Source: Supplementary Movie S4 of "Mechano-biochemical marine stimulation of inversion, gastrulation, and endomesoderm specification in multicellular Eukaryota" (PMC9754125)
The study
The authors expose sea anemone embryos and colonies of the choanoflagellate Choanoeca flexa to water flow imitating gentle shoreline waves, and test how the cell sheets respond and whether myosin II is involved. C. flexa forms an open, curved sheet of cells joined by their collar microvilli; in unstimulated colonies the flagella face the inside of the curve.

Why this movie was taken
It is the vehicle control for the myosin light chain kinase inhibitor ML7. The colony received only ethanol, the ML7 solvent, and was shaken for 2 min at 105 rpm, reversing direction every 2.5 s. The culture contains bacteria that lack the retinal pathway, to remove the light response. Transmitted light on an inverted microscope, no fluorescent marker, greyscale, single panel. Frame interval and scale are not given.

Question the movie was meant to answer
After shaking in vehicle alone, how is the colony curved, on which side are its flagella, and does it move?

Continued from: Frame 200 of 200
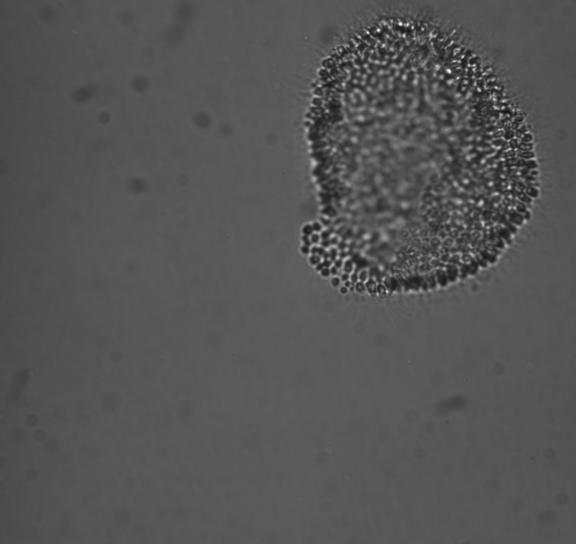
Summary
*Choanoeca flexa* builds a cup from one layer of choanoflagellates joined by their collars. In other work, contraction of actomyosin at each cell's apical end probably drives the sheet to turn inside out, giving tighter packing and faster swimming but weaker feeding flow (PMC7616088). Here the colony already appears flagella-out at frame 1 and stays so through frame 200; the inversion itself was not filmed. Time is in frames only, because the interval is unknown.

The colony spins in one sense from the first frame to the last, through about one and a quarter turns. It starts near 3° per frame, slows, almost stops around frames 52–58, reaches 3–4° per frame at frames 100–125 and settles near 2.5° per frame. The lobe seen at frame 1 is the lip seen at frame 200 and can be followed around the rim throughout. The cup tilts into a crescent by about frame 57, then rolls back until it is seen nearly along its axis by frame 112. Rim and floor turn together and cells stay packed, so collar links probably carry the load. Rolling explains most outline changes; refocusing at about frames 161 and 167 explains sudden changes in sharpness.

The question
After shaking in ethanol, the colony is a strongly curved cup with its flagella on the outer, convex side, and it moves. Frames 1, 112, 146 and 200 show projections, probably flagella, around much of the margin, and frame 75 shows the cup in oblique profile. Spinning is clear throughout. Forward swimming is well supported: settled specks show the stage is still at frames 17–44 and 48–200, the path curves with the spin late on, and from about frame 95 most distant particles drift in toward the colony, which suggests pumping rather than one current.

The movie therefore answers the question clearly for curvature and movement, and fairly clearly for flagellar side. One caution is that the colony travels convex side first in frames 46–75, whereas flagella trailing each cell should push a flagella-out cup concave side first; tilt out of the image plane may explain this. It shows one vehicle-treated colony after shaking. Showing that shaking caused inversion needs the same colony beforehand or unshaken controls; a role for myosin needs ML7-treated colonies. The next supplementary movie, which has a blank caption but may be such a colony, shows one that neither spins nor travels and has no visible fringe.

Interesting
First, the colony spins in one sense throughout, with one near-pause. Its shape, or a shared bias in flagellar beating, could generate torque. The spin is certain; its cause is not. Scoring handedness in many colonies, viewed from a known side of the cup, would separate chance asymmetry from true chirality.

Second, a flap of sheet protrudes beside a notch (frames 1, 75 and 200). It could be a growing edge, a tear or a region that inverted incompletely, and might steer the colony. I am confident that it is colony sheet and unsure of its role. Labelling actin and active myosin, and cutting the flap off with a laser, would test this.

Third, the sheet rotates almost rigidly, with neighbours kept. Collar links may resist shear even while permitting inversion. Confidence is moderate, because tracking was two-dimensional and focus changed. Three-dimensional cell tracking before and after inversion, with local collar ablation, would test this.

